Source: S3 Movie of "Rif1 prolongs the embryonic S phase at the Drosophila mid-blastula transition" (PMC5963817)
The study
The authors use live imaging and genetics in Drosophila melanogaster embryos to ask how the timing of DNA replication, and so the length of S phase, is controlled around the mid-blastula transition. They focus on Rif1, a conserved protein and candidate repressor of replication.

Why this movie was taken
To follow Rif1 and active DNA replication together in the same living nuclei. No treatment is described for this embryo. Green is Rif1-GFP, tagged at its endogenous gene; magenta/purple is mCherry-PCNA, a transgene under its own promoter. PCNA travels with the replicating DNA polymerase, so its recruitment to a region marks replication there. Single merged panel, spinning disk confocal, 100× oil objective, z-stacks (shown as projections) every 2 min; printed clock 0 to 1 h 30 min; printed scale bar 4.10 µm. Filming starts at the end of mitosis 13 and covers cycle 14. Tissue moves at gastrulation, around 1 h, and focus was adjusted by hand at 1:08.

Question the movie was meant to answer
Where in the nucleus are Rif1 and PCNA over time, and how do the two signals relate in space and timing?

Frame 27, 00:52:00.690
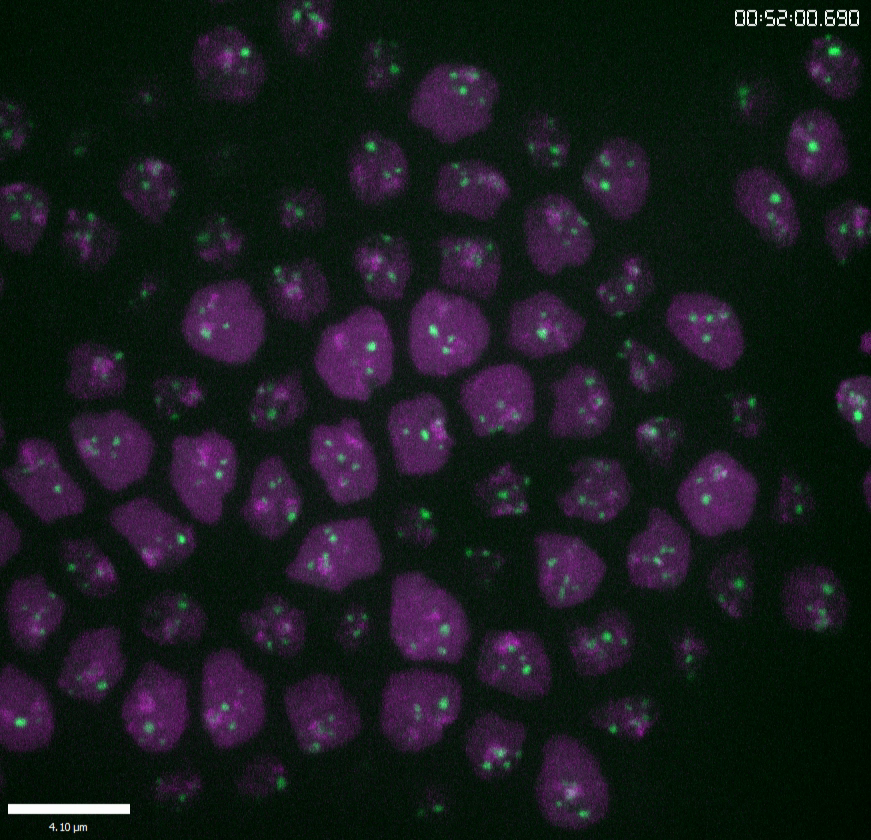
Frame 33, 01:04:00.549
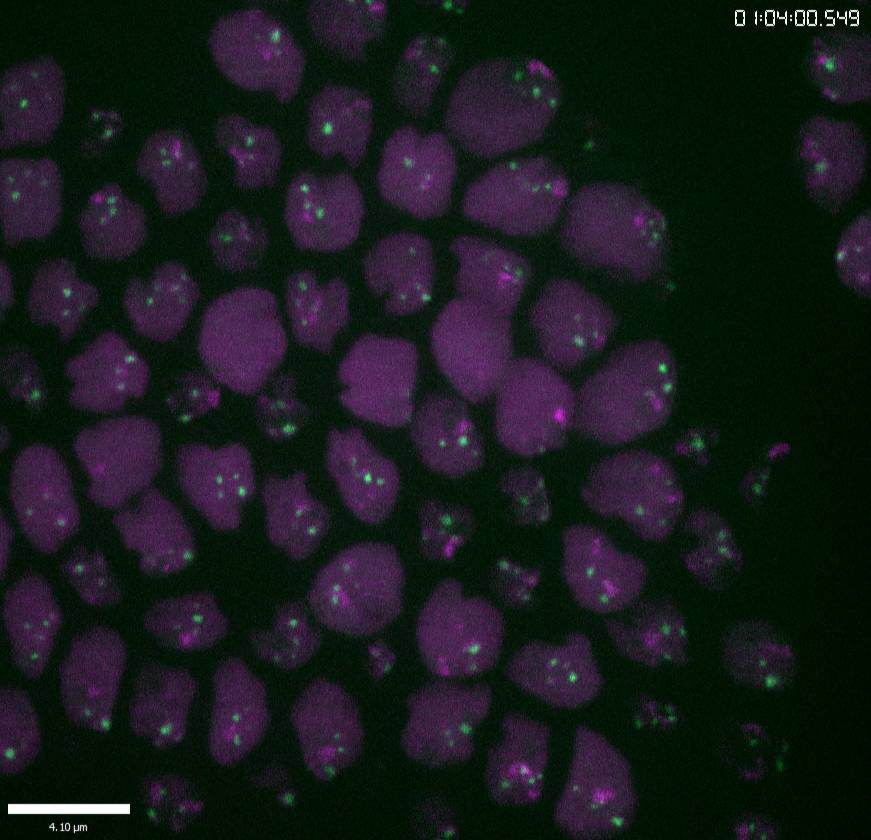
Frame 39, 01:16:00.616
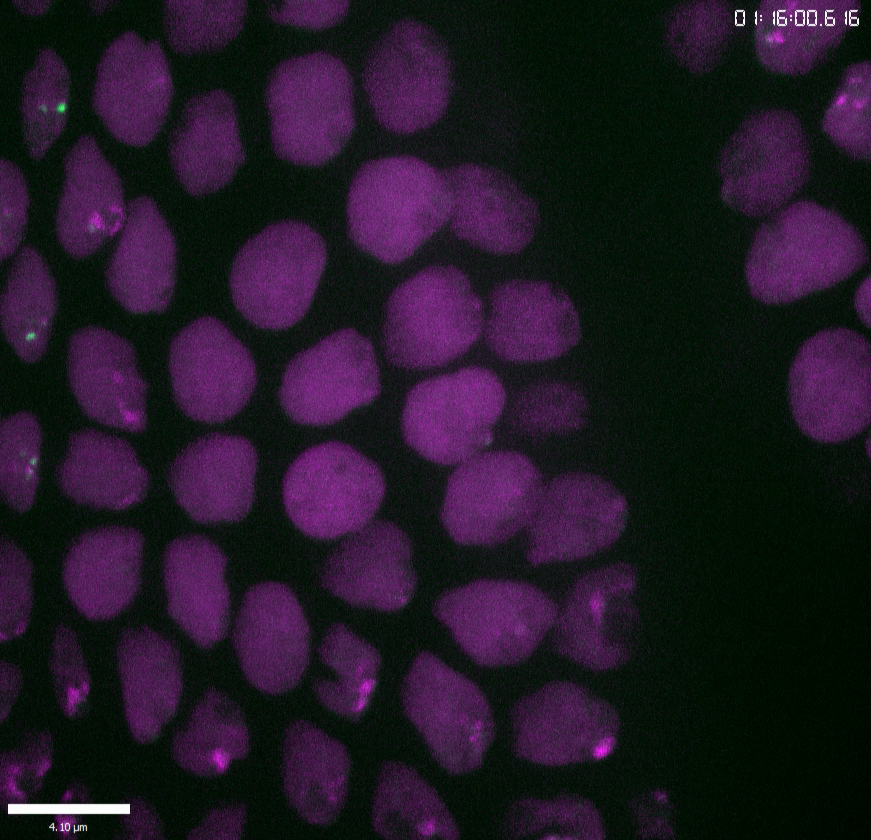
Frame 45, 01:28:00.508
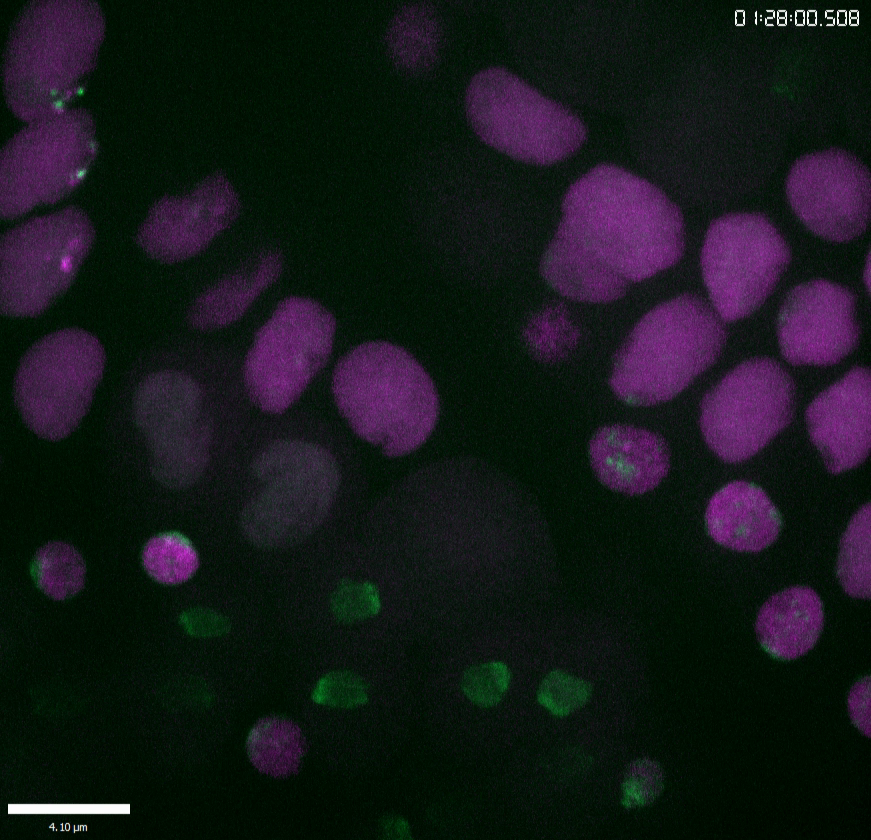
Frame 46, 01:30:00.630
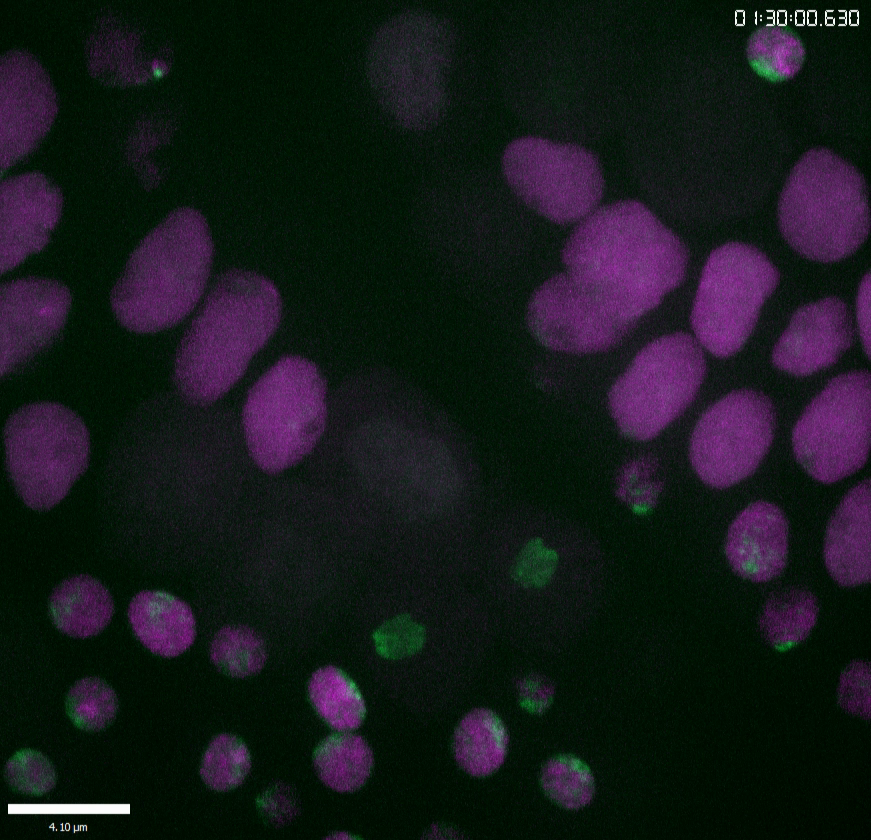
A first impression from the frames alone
PCNA builds up over Rif1 foci before they disappear, so the last handover may be release during replication rather than clean release first. Seen: at 1:08 many remaining Rif1 foci look pale from overlapping PCNA. By 1:12 large PCNA patches sit at the same side with little Rif1, and most are gone by 1:16. A strict 'Rif1 leaves, then forks fire' order predicts Rif1-dim, PCNA-poor sites in between, and these are not obvious. Inference: early forks may enter a block that still holds Rif1, and their passage or local kinase activity may strip the rest, making release self-reinforcing. The overall PCNA brightening at 1:08 and z-projection both exaggerate overlap.

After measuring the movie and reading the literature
PCNA joins the last Rif1 spots before loss
Near the end of DNA copying in fly embryo nuclei, the replication protein PCNA piles up at the last spots that still carry the blocking protein Rif1, in 42 of 46 nuclei at 1:08 of one movie, but whether Rif1 starts to leave before PCNA arrives could not be settled.

Rif1 keeps satellite DNA unreplicated. The source paper gives a strict order: Rif1 leaves and falls to background, then PCNA loads, with no overlap. The first reader suspected that the last handover blurs.

First, what could not be tested. The 2-min movie does not give order at a locus: nuclei move too far, and only 1 of 57 foci was linked across the key step. No single planes cover these minutes, and no available movie blocks forks after Rif1 foci form. Cause is therefore untested.

What is seen is solid for one embryo. At 0:38, PCNA at Rif1 foci exceeds nearby points in 32 of 86 nuclei. At 1:06-1:12 it does so in 47/51, 42/46, 32/33 and 26/30. Foci of equal green brightness show the same rise. Individual foci vary: only 56-68% pass a fixed PCNA threshold at 1:08-1:12, against 22-37% of nearby points. The rise starts before the brightness jump at 1:08, and bleed-through is too small to make it. Rif1 foci then vanish while PCNA patches remain.

Repeats are limited. S7, with accelerated S phase, shows it at one frame, in 9 of 11 nuclei, and not earlier. S5, filmed every minute in cycle 15, has too few nuclei and shows no group excess before its last minutes. Its one clean focus has Rif1 at about 58% of its start when PCNA first appears, and both then change in opposite directions. That trace also shows Rif1 dipping before PCNA, but dips of this size occur in a third of persisting foci, so I do not claim that order.

The overlap could be literal or a matter of scale. A focus is a large block of repeats; PCNA arcs round Rif1 cores suggest that some parts replicate while others stay blocked, so the authors' order may hold at every origin. Projection may add to it. Yet the 'no overlap' wording looks too strong for these minutes: Fig 2A itself shows dim Rif1 at a bright PCNA site, and the single-plane evidence is from other times. The paper's own decay over two minutes and replacement within one already imply a mixed interval.

The reader's mechanism, forks or kinase stripping the rest, has no direct support here. Cho and colleagues proposed that feedback in 2022, while describing PCNA after dispersal. Geminin cannot decide, since it prevents foci from forming. What remains new is a measured overlap at the last foci: a modest refinement, best tested by fast single-plane imaging of one tagged satellite.

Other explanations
1. Mixed sub-domains inside one focus: the outer or neighbouring satellite DNA has lost Rif1 and replicates, the rest still holds it, and strict release-then-fire holds locally. About 50%, compatible with the best explanation. FOR: PCNA rims or arcs round Rif1 cores in several f35-36 foci (seen by eye, not counted); outside-in decay in the paper; side-by-side signals in S5 before exchange. AGAINST: the clean S5 focus gains PCNA at its centre too, which projection could still give.
2. Projection and crowding of late satellites alone. About 20%. FOR: all these movies are projections, tissue tilts at gastrulation, and the paper's single-plane images show no overlap (at other times). AGAINST: the same-nucleus comparison at f34-37; centred excess.
3. Bleed-through, video colour compression or the f35 display jump as main cause. About 5%. FOR: small green-linked red excess early. AGAINST; red excess rises as green falls.
4. Forks or local kinase strip the remaining Rif1 (first reader). About 20%; untested. FOR: only the co-decay. AGAINST/neutral: PCNA at a focus predicted its loss marginally in S3 (logit .14, CI 0 to .30) and not in S7 or S5; those links are unreliable.
5. Rif1 starts to leave first and PCNA follows before the loss is complete (authors' order, softened). About 60%, inference from the paper's statements; my one clean trace agrees but is within noise.

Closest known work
PMC9245680 (Cho, Seller, O'Farrell 2022; opened), nearest. Same system, Rif1 and PCNA imaged together; hubs said to disperse abruptly just before replication. Its Discussion already offers that origin firing might promote Rif1 dissociation and 'feedback and destabilize Rif1 hubs'. Cdc7 inhibitor prolongs foci, with PCNA later at those places 'shortly after the dispersal of Rif1', which speaks against overlap there. The inhibitor does not separate kinase from forks. SI figures not seen.
PMC5963817 (source; opened): same data, states no overlap.
PMC6185109 (opened): Rif1 at active forks in follicle cells and enriched on nascent DNA in S2 cells; another tissue, no handover.
PMC9906048 (abstract only): RIF1 near newly made DNA.
LEFT AS NEW: only the measured overlap at the last foci (42 of 46 nuclei at 1:08), against a published 'no overlap'. The feedback idea is not new.

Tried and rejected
Automated focus linking: failed in gastrulation. Nucleus galleries by template matching: jumped between nuclei. First ring-normalised test: replaced by green-matched and same-nucleus controls. Frame-45 leak slope .66: contaminated by S15 nuclei with real PCNA. My earlier claim that Rif1 falls first in S5: withdrawn, because a .80 minute ratio is common in persisting foci (32% of 31). Claim that S5 repeats the overlap: reduced to suggestive, since foci were at or below nearby points in most nuclei before f13; early S5 per-focus shares also showed no excess (.31/.33, .47/.45, .49/.43). S4 gave no centred excess in most frames (-5 to +6, errors 2-6).

